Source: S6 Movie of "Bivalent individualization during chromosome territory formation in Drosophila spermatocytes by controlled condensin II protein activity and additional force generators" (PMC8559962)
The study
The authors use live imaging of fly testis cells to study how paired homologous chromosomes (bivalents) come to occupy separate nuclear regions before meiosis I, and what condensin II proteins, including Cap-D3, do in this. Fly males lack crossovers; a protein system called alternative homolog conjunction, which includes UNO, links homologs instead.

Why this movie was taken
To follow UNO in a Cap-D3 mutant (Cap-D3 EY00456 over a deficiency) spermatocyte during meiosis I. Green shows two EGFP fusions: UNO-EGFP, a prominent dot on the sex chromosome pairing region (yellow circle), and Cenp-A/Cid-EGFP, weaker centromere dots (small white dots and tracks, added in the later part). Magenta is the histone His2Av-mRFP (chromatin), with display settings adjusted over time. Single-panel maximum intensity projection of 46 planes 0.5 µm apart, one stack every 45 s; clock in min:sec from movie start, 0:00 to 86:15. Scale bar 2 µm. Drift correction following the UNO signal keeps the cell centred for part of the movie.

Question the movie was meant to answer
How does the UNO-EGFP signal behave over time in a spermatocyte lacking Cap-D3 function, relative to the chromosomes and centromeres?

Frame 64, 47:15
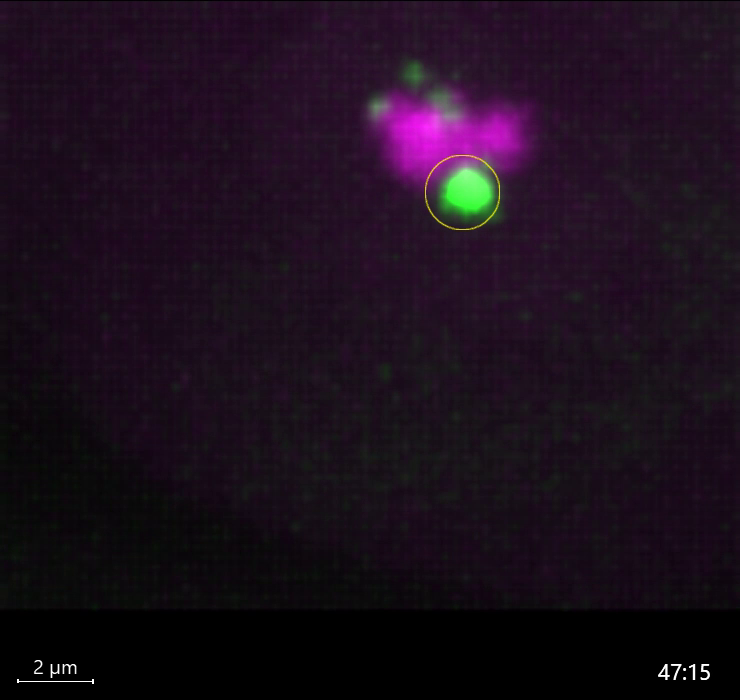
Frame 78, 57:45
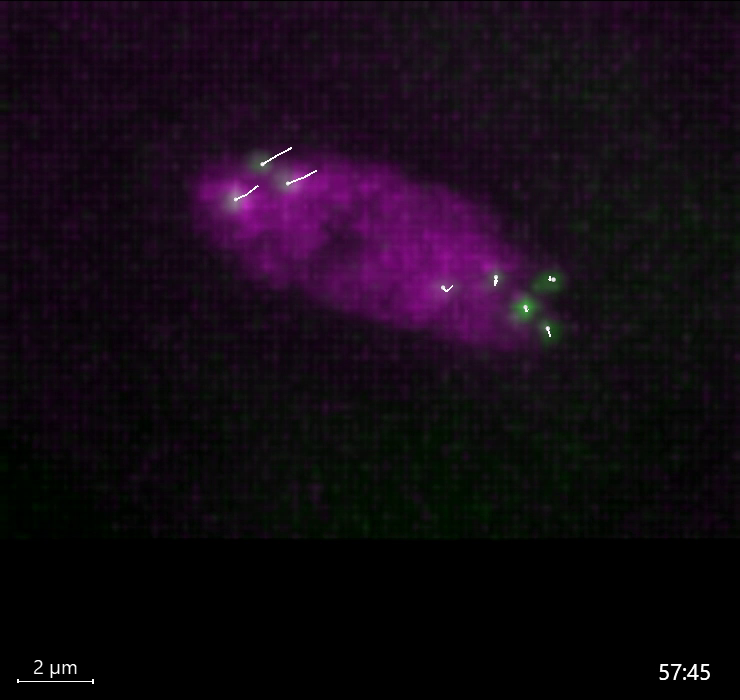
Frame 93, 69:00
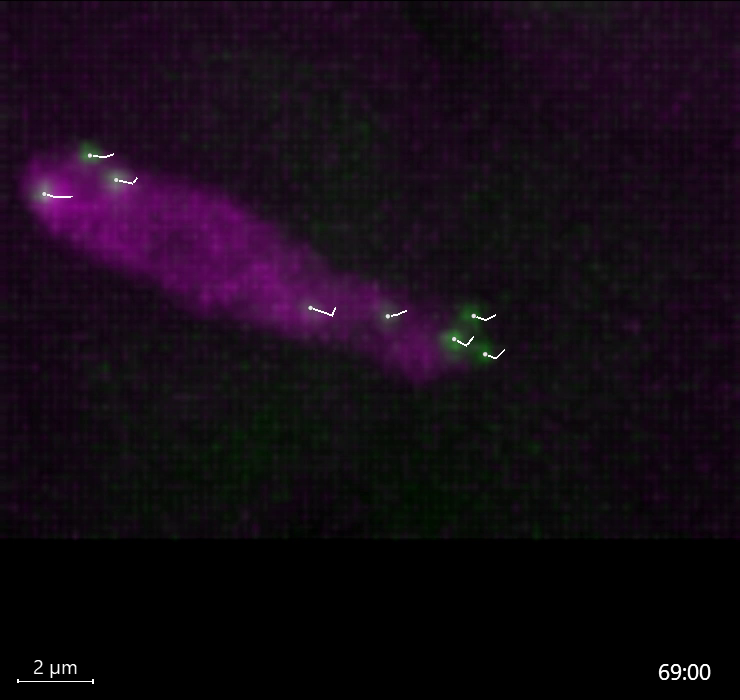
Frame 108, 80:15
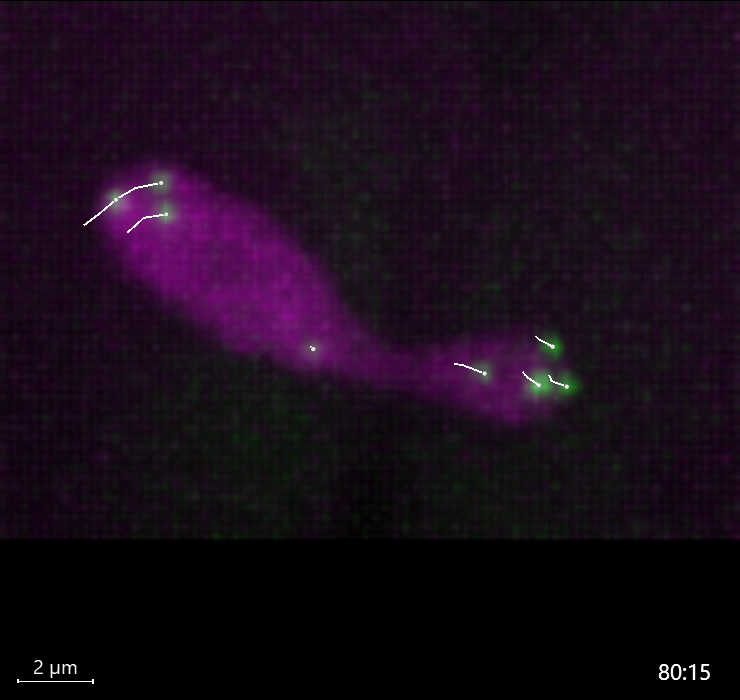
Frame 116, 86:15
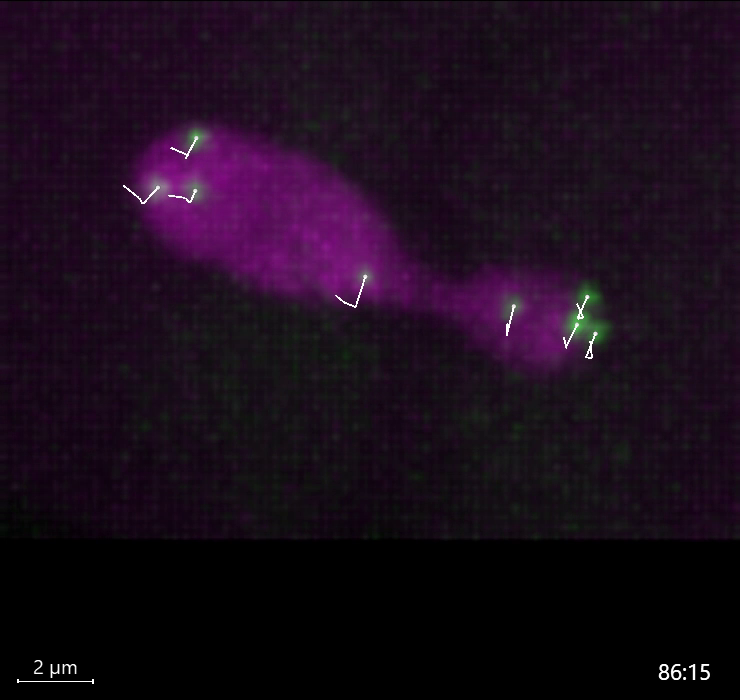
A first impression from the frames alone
Two lagging centromeres part abruptly over 20 min after anaphase onset, possibly one bivalent disjoining late. Seen: the two laggards stay about 2-2.5 µm apart from 66:00 to 75:45, both on the five-centromere side. Their gap then jumps to about 4.5 µm by 80:15 and stays near 4 µm. One moves back toward the three-centromere group while the other closes slightly on its own leaders. Inference: they may be homologous centromeres of one bivalent that stayed linked after X-Y UNO was lost and came apart only when the neck formed. This reads the late 4:4 as delayed disjunction rather than random recoil, and suggests that release can be asynchronous between bivalents. Two unrelated chromosomes pushed apart by a furrow remain possible.

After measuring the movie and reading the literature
Two lagging centromeres part as nuclear neck narrows
In one fly sperm-precursor cell lacking a chromosome-organising protein, two centromeres that trailed together drifted apart slowly and then, over about six minutes while the chromatin between them was narrowing, ended in different chromatin lobes; whether they were partner chromosomes and what moved them is untested.

What could not be tested comes first: nothing here labels chromosome identity, membrane, furrow or spindle, depth is lost in projection, and neither other Cap-D3 movie runs through late telophase. The event is seen in one cell, and in 0 of the 3 other movies (none of them Cap-D3) long enough to show it.

The cell lacks Cap-D3, so its chromosomes enter meiosis I as one clump. After the XY UNO dot fades, three centromeres lie left and five right; two of the five, A and B, trail inside the chromatin.

The parting is real but gentler than reported. A and B are 0.87 um apart at 54:45, widen slowly to 2.2 um by 74:15, then faster to 4.4 um by 80:15, where they stay near 4-4.6 um. The rate rises from 0.045 to 0.34 um/min, against about 0.1 um noise. The fast phase lasts about six minutes, with no single break.

In that phase the leading centromeres stay 11.3 um apart, so spindle lengthening is an unlikely driver. A closes on its trio by 1.3 um, B on its leader by 0.6 um. The chromatin between them has been thinning, 2.0 to 1.4 um over nine minutes, and reaches 0.7 um at 81:00. I favour passive parting as one mass becomes two lobes. One measurement cuts against the simplest form: the left lobe hardly shortens over those frames (9.38 to 9.22 um), while A moves 1.6 um away from the neck. Elastic recoil of A after a tether yields would look much the same.

Could A and B be homologs released late? They begin as neighbours and end in different lobes, giving 4:4. But centromeres are clustered in this mutant, so neighbours need not be partners. The slow early widening does not exclude a tether, since the whole mass was stretching then. The authors say dots cannot be assigned to bivalents and 4:4 is an upper bound for correct segregation; they could not see autosomal UNO in Cap-D3 cells. Homolog release is neither supported nor excluded.

Elsewhere: the control separates cleanly, Cap-H2 laggards stay on one side, a lagging pair in Cap-H2 overexpression parts fast without a neck, and the other Cap-D3 movies end too early.

Fig 5B shows this cell's end state, and the paper reports lagging and bridges. Fixed work found homologous and heterologous bridges; uncleavable UNO leads to chromatin cut at cytokinesis. What is added is one time course. In this cell the 5:3 arrangement before neck closure became 4:4 after it, so the time of counting matters.

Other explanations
1. Delayed disjunction of one bivalent (A and B homologs), about 18%. For: adjacent at 54:45, final 4:4, recoil of A away from the neck, and homologous bridges are known in Cap-H2 mutants. Against: centromeres of all chromosomes are clustered in this mutant, so neighbours need not be homologs; no identity mark; a fixed-then-released gap is not seen. That last point is weak, because an elastic tether can also creep: the early widening (0.87 to 1.80 um) runs alongside whole-mass stretching (leaders 6.41 to 10.30 um).
2. Non-homologs joined by residual heterochromatin linkage and pulled apart, about 17%. For: the source paper infers such associations even without conjunction proteins. Against: no distinct tether seen. The pixels cannot separate this from rival 1.
3. Mis-attached (for example merotelic) centromere A finally moving to the left, about 8%. For: A reverses relative to its trio. Against: it stops far from the pole; no spindle label.
4. Projection tilt or tracking artefact, about 2%. Against: separate raw peaks, smooth trend, flat leader distance.

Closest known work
Nearest: PMC8559962 (source, opened in part): same cell and end state, lagging and telophase bridge resolution; mnm reduces bridges from 44% to 8%. What is left as new is only the time course of one centromere pair.
PMC2562520 (opened, passages): Cap-H2 anaphase I bridges between homologs and heterologs, partly suppressed by teflon, also bridges in Cap-D3; fixed cells with FISH, so identity but no time course.
PMC7529252 (opened, passages): uncleavable UNO causes bridging and decondensing chromatin cut by cytokinesis; in a uno+ background large autosomes separate with slight delay while XY lags. Differs: there the linker persists, here XY UNO is lost on time.
PMC6538143 opened, search words gave no match. PMC9612826, PMC7529219, PMC7101234 seen as search results only.

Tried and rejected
Single abrupt jump: rejected, about 6 min. Spindle elongation as cause of the fast phase: not supported, leaders flat; but leaders do separate during the slow phase (0.348 then 0.145 um/min), so general stretching can explain that part. Repeated frames: none. Pair separation before 54:45: withdrawn, second peak is circle overlay. Lobe shortening as carrier of A: an earlier 10.16 to 8.81 um figure used selected frames; over frames 100-108 it is 9.38 to 9.22 um. Second tracker lost A and left trio; discarded. X or Y identity of A and B from the fading UNO dot: not resolved. Repeats sought and not found.

